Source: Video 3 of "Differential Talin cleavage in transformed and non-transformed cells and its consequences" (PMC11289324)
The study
The authors express talin, a large protein linking integrins to the cytoskeleton, tagged at both ends in cultured melanoma cells and non-transformed human foreskin fibroblasts (HFF). They examine focal adhesions and cutting of talin by the protease calpain, using blots, intensity ratios and fluorescence recovery after photobleaching (FRAP).

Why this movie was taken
It is the representative dual FRAP recording of an HFF cell expressing wild-type GFP-Talin-mCherry. GFP marks talin's N-terminal (head) end and mCherry its C-terminal (rod) end. Both channels were recorded simultaneously by TIRF with two cameras and a 60x objective. The single panel appears to be a green/red overlay, presumably GFP green and mCherry red, with yellow where both are strong. The printed clock runs to 61.8, apparently seconds, or about 0.3 s per frame over 207 frames. The bleached region is not marked in the frames supplied; no scale bar is given.

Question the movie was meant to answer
When talin in a focal adhesion is photobleached, how does the signal of each tag change over time, and do the two tags behave alike?

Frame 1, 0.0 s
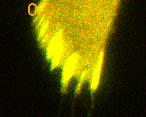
This fibroblast grips its substrate through focal adhesions, where integrins bind matrix outside the cell and talin links them to actin inside. Talin's N-terminal head, here carrying GFP, binds the integrin tail and membrane; its long rod, ending in mCherry, binds actin and, when stretched by actomyosin pull, vinculin. Other work shows that talin exchanges between adhesions and a cytosolic pool, and that calpain can cut head from rod. Bleaching will destroy the fluorescence of resident molecules without removing them, so recovery will report the arrival of unbleached talin. Intact talin should bring both tags back together; separated fragments could return at different rates.

At this moment the adhesions look mature and talin-rich, apparently before any bleach. Several elongated plaques line the tapering cell edge, roughly aligned along the cell's axis as expected under stress-fibre tension, and both tags are strong throughout them. A dimmer, diffuse pool with both tags fills the cell body, probably the reserve for exchange. Faint strands beyond the tip may be retraction fibres, suggesting a trailing or withdrawn edge. Overlap shows that both ends are present, not that every molecule is intact; the plaques look near display saturation, and the opposite GFP and mCherry fringes at the two cell margins probably reflect camera misalignment.

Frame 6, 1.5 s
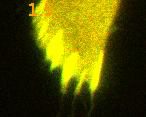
The adhesions hold steady over these 1.5 s: every plaque keeps its outline and position, with strong signal from both tags. Both tags brighten slightly across the whole cell, GFP by about 7% and mCherry by about 2% in the cell body. A rise that even and fast is more likely illumination settling than talin recruitment. No patch of either tag has gone dark, so this still looks like the pre-bleach baseline.

A constant signal would not mean that talin is immobile. While every copy is fluorescent, a molecule leaving an adhesion and one replacing it from the cytosol look the same, so balanced exchange and a fixed scaffold cannot be told apart until the residents are bleached. The stillness does show that the plaques are not visibly growing, sliding or disassembling on this timescale, as expected for mature adhesions, which in other fibroblasts remodel over minutes. A sudden loss confined to one plaque would therefore point to bleaching rather than disassembly, though near-saturated display could hide small changes here.

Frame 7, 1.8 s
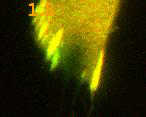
The bleach has now hit, and it destroyed talin's fluorescence rather than dismantling the adhesions. Within one 0.3 s frame the central plaque falls to about 15% of its mCherry and 24% of its GFP display signal, far faster than adhesions come apart. The thin plaque beside it keeps roughly half its signal at its base but loses nearly all of it toward the extension. The plaques nearest the outer margins stay above 90%, so the cell still appears anchored; dark talin presumably still links integrin to actin in the bleached plaques. The broad plaque dims steeply on the flank facing the central plaque, leaving a bright outer strip and a dimmer, GFP-rich inner strip. The edge of the bleach beam crossing one plaque would produce this, although two closely packed adhesions are also possible.

The surrounding talin pool also dims, grading into the cell body over a wide zone; beam spread or diffusion during the pulse could explain this. What remains is biased toward GFP, most simply because mCherry bleached more completely. Head fragments entering faster is possible but untested here, so each tag's recovery must be measured from its own post-bleach level.

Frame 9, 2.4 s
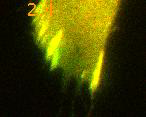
Talin from the unbleached cytosol is already flowing back into the bleached tip. Over 0.6 s the whole dark zone brightens in both tags, and the gain is largest in the most deeply bleached core, at the central plaque and just behind it, and falls off outward. A concentration gradient running down by diffusion gives this pattern, because filling is fastest where the hole is deepest, perhaps with some talin dropping in from cytoplasm above the thin TIRF layer. This supports the earlier view that the pulse also bleached part of the mobile pool.

The adhesions lag behind. The central plaque site is still darker than the cytoplasm around it, and the thin neighbour is still a remnant, so little fluorescent talin has yet bound there. Early signal over a plaque is therefore mostly diffuse talin.

Both tags return to the pool, as intact talin would predict, though separate fragments could also diffuse this fast. The GFP bias persists near the tip and in the inner strip, consistent with deeper mCherry bleaching.

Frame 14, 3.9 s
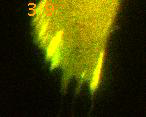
Soluble talin keeps spreading toward the tip, but the diffuse pool is far from level. Beside the central plaque the pool has regained about a third to two-fifths of the signal it will need to match the cell body, and it stands at roughly 60% of its pre-bleach mCherry and 65% of its GFP. The GFP bias in this central zone fades as mCherry signal returns, as expected if molecules carrying both tags mix in from unbleached cytoplasm; freely diffusing fragments could look similar. Meanwhile mCherry dims by a few percent in the cell body, probably partly because bleached copies are spreading outward. The short strands just beyond the tip also brighten with both tags, most clearly from about 3.3 s, so they are probably thin cell extensions open to the cytoplasm and refilled last.

Bound talin has hardly followed. The central plaque site is no brighter than its flanks in GFP and still darker in mCherry, and the inner strip stays GFP-rich beside its bright outer partner. Fluorescent talin is arriving around the bleached adhesions but has not visibly accumulated there, so binding probably lags delivery, although delivery itself is unfinished.

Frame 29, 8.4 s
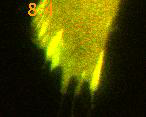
Talin delivery is slowing as the soluble gradient runs down, and the first talin may now be binding in the central plaque. The tip pool keeps filling through these 4.5 s and reaches about three quarters of its pre-bleach level in both tags, though it is still dimmer than the cell body. Its GFP bias weakens, and the short extensions brighten with both tags.

The plaque site gains faster than the cytoplasm beside it: its core draws level with its flanks at about 5 to 7 s and by 8.4 s stands slightly above them, in GFP a little before mCherry. The excess is too small to outline a plaque against the noise, so most sites are probably still held by bleached talin. The earlier lead of GFP is expected from its higher residual signal.

The inner strip shifts from GFP-rich toward a more even balance mainly before about 6.5 s, while the pool around it is refilling, then pauses. Diffuse talin could supply most of that gain, so it is weak evidence of binding. The unbleached plaques hold their shape and position, so the cell's grip appears unchanged while molecules are replaced.

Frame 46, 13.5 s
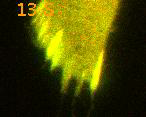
Fluorescent talin is now accumulating in the central plaque itself. Between 8.4 and 13.5 s the plaque site gains roughly twice as much signal as the cytoplasm beside it, and from about 12 s its core is clearly brighter than both flanks in both tags, along the axis of the original plaque. Any single frame hides this low-contrast shape in noise. Soluble talin would not concentrate there, so bleached copies are probably unbinding from surviving sites and tagged talin is taking their place. mCherry gains slightly more than GFP, as expected from its deeper bleaching.

The inner strip also edges toward an even tag balance and begins to merge with its bright outer partner, but its mCherry gain is no larger than that of the pool nearby and its GFP is near display saturation, so diffuse talin could account for it. The short extensions at the tip brighten with both tags, as late-filling cytoplasm would.

The unbleached plaques keep their shape and position. Near the end, the cell margin beside the unbleached adhesions farther from the tip starts to push a faint talin-containing fringe outward.

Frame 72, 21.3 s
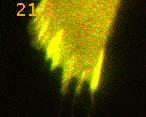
Talin exchange has now restored a recognisable core in the central plaque. Its excess over the flanking cytoplasm roughly doubles between 13.5 and 21.3 s, in both tags, and passes half of its eventual value at about 15 to 16 s. The diffuse pool beside it rises much less, so this gain fits talin binding at sites freed by bleached molecules. The plaque is still dimmer than the unbleached ones, so many sites probably remain occupied by dark talin.

The thin neighbour's base already stands above its surrounding pool by about as much as before the bleach, having lost only about half its signal. Its outer end, along the extension, is still filling. The inner strip almost merges with its outer partner, though display saturation hides how complete this is. Both tags contribute everywhere, as intact talin would predict.

The cell margin beside the unbleached adhesions protrudes: a thin sheet carrying both tags moves outward by about a quarter of the broad plaque's width, reaching its limit at about 17 to 20 s away from the tip while the margin closer to the broad plaque is still advancing. It is probably a lamella extending or settling into the TIRF layer; the adhesions behind it stay in place.

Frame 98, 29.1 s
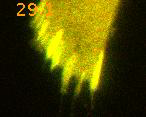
Talin binding keeps rebuilding the central plaque. Its core rises further above the flanking cytoplasm through this interval, reaching about nine tenths of its eventual excess by 29.1 s, while the pool beside it gains little. The recovered shape is elongated, parallel to the unbleached plaques and within the original footprint, so the signal most simply marks fluorescent talin replacing bleached copies in a surviving adhesion. It remains dimmer than the unbleached plaques, suggesting that some sites still hold dark talin.

Both tags rise together, with neither ahead by more than a few percent of its own recovery. This fits intact talin but does not exclude modest rate differences. The inner strip has almost merged with its outer partner, where display saturation hides further gain. The thin neighbour changes little at its base.

The margin's protrusion shifts along the cell edge. Away from the tip it is already drawing back, while the part closer to the broad plaque reaches its greatest extent at about 24 s and stays out, and the stretch next to that plaque is still advancing. Active advance and withdrawal of a thin lamella, or a lifting and settling of it in the TIRF layer, could produce this; the adhesions behind it hold their positions throughout.

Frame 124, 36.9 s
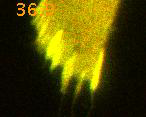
Bleached talin is still being replaced inside the surviving adhesion, more slowly than before. The central plaque brightens steadily in both tags, and its edge against the pool sharpens. It gains signal in place without sliding or visibly lengthening, which fits talin loading onto an existing integrin-actin scaffold better than a new adhesion growing there. Its core is nearing display saturation, so the dimmer rim, still rising, is now the better guide; exchange looks incomplete, with a slower or immobile fraction still possible.

Both tags rise along the plaque without a lasting bias, again as intact talin would predict. The inner strip is now nearly indistinguishable from its outer partner, so display saturation prevents further reading there.

The cell margin now withdraws. The stretch away from the tip pulls back past its starting line, while the part nearer the broad plaque stays extended until about 35 s and then begins to retract quickly. Protrusion and retraction therefore occur at different times along the edge; in other motile fibroblasts, Rho GTPase activity at the edge fluctuates on sub-minute timescales (PMC4766498), and similar local control is a plausible guess here. The unbleached plaques do not move, so the edge cycles while the cell keeps its grip.

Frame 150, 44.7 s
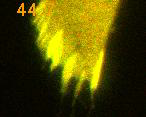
Talin keeps accumulating in the recovering adhesion, which now looks like a whole plaque with a blunt end facing the cell body. The gain over nearly 8 s is small: the core is close to display saturation, but the dimmer rim still rises in both tags, while the surrounding pool changes only slightly. The plaque fills within nearly the same footprint, so this still fits talin exchanging at existing sites better than adhesion growth. Some sites are probably still held by slowly exchanging, bleached talin.

Both tags rise together there, again without a lasting bias. The thin neighbour's base holds the same modest excess over its pool that it had before the bleach, so it looks like a small adhesion rather than a poorly recovering one. Its outer end along the extension is dimmer than before the bleach and still gaining, perhaps because talin reaches or binds that narrow strip slowly.

The cell margin completes its retraction by about 38 to 41 s. Away from the tip it lies slightly inside its original line, and the thin talin-containing fringe is gone. The unbleached plaques behind it stay in place, so the withdrawal does not visibly detach the cell.

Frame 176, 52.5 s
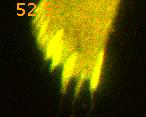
Talin exchange continues to refill the recovering plaque, about 50 s after the bleach, but the gain is again small and smooth. Most of the visible rise is at the end facing the cell body, which remains dimmer than the core but brightens by about 4 to 5% in both tags. The core itself is near display saturation, so further recovery there is hidden. The footprint and the pool hardly change, so replacement at existing sites remains the best reading.

Both tags still rise together, as expected if mostly intact talin is exchanging. The thin neighbour's base is steady.

At about 45 to 46 s the retracted margin away from the tip extends again, quickly and nearly back to its starting line, then holds there, so this edge goes through repeated small advances and withdrawals. The unbleached plaques and small marginal adhesions hold their positions, so the cell keeps its grip while its talin turns over and its edge moves.

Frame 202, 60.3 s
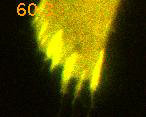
Talin exchange in the bleached adhesion is approaching a plateau, nearly a minute after the pulse. The rim of the plaque, where the display is not saturated, now brightens by only about 1 to 2% in ten seconds, several times slower than around 40 s, and the end toward the cell body is only slightly fuller. The plaque keeps its footprint. Its core is close to display saturation, so a remaining immobile fraction cannot be judged there.

A small dim spot in the cytoplasm just behind the plaque persists. It was faintly visible before the pulse and stays about 20% dimmer than the surrounding pool, so it is not a leftover bleach mark. The membrane there probably lies farther from the substrate, or an organelle excludes talin.

Neither tag shows a lasting lead in the plaque, consistent with head and rod mostly arriving together in intact talin. The margin that re-extended stays out with little change, and the unbleached plaques hold their positions.

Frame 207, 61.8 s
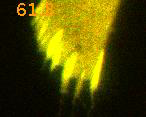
Talin exchange produces no visible change in these last 1.5 s: the refilled plaque, the thin neighbour and the unbleached plaques keep their shape and position, and their brightness varies only within frame-to-frame flicker. The dim cytoplasmic spot behind the plaque also persists. Recovery is slow by now but may not be complete, because the plaque's unsaturated rim was still creeping upward over the last ten seconds or so and its core is hidden by saturation.

Across the recording, the soluble talin beside the plaque regained half of its eventual signal about 3 to 5 s after the bleach, whereas the plaque's excess over that pool reached half only about 14 s after it, in nearly the same footprint. That lag supports exchange at binding sites as the slower step, although the pool was still filling as binding began. The cell kept its visible adhesions while part of its edge protruded and withdrew. After the early GFP bias, which probably reflected deeper mCherry bleaching, the two tags recovered together within a few percent. This fits mostly intact talin, but neither smaller rate differences nor an immobile fraction can be judged from a saturated display.

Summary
Talin links integrins to actin in the fibroblast's focal adhesions and exchanges with a soluble pool. From 0 to 1.5 s, elongated, talin-rich plaques lined the cell tip and stayed in place. By 1.8 s the bleach had erased most signal from the central plaque, dimmed its thin neighbour and the near flank of the broad plaque, and darkened a wide zone of cytoplasm. Unbleached talin then filled that zone, fastest where it was darkest, as diffusion predicts. The pool beside the plaque regained half of its eventual signal about 3 to 5 s after the bleach but was not level by 3.9 s and kept rising slowly.

Adhesion-bound talin returned more slowly. The central plaque stood above its surroundings from about 7 s, clearly by 12 s, reached half of its eventual excess at about 15 to 16 s and most of it by 30 s; its rim was still creeping upward at 60 s. It returned in nearly its original place while its neighbours held position. Talin was therefore probably replaced on a surviving scaffold, with exchange at binding sites the slower step, although delivery and binding overlapped. Meanwhile the margin beside the unbleached adhesions protruded and retracted.

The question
The movie answers this partly. Both tags fell at 1.8 s and returned first to the cytoplasm, then to the adhesion over tens of seconds. About 24% of GFP display signal and 15% of mCherry remained in the central plaque, most simply because mCherry bleached more deeply, so the tip looked GFP-rich at first; the plaque's balance was back near its starting value by about 20 s. Scaled from its own post-bleach level to its final level, mCherry over the plaque had recovered 34, 54, 67 and 88% at 3.9, 8.4, 13.5 and 29.4 s, and GFP 38, 57, 70 and 86%. The tags thus behave alike within a few percent, as mostly intact talin would predict, but similar recovery does not prove that each molecule is intact. These values include cytoplasm over the plaque, and display saturation distorts them and hides any immobile fraction, so raw, normalised curves are needed.

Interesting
First, the cell edge cycles while its adhesions stay put. A thin talin-containing fringe pushes out by about a quarter of the broad plaque's width, peaking at about 17 to 20 s away from the tip and at about 24 to 35 s closer to it, retracts by 38 to 41 s, and partly re-extends at 45 to 46 s. Local actin protrusion may travel along the edge, or the membrane may lift and settle in the TIRF layer. I am fairly sure of the movement, not its cause. A membrane marker with an actin probe and interference reflection imaging would separate these.

Second, the thin plaque recovers in two parts. Its base regains its modest pre-bleach excess over the pool within about 10 s, having lost only half its signal, while its outer end along the extension is still gaining at 60 s. Slow delivery along a narrow extension, or slower exchange there, could explain this. Confidence is moderate because the structure is small and mixes with cytoplasm. Smaller bleach spots at each end, with a freely diffusing marker, would test it.

Third, a small dim cytoplasmic spot behind the plaque is faintly present before the bleach and stays about 20% dimmer than its surroundings to the end, so it is not a bleach mark. Locally raised membrane or an organelle excluding talin could explain it. I am fairly sure it persists and unsure why; membrane and organelle dyes, or interference reflection imaging, would help.

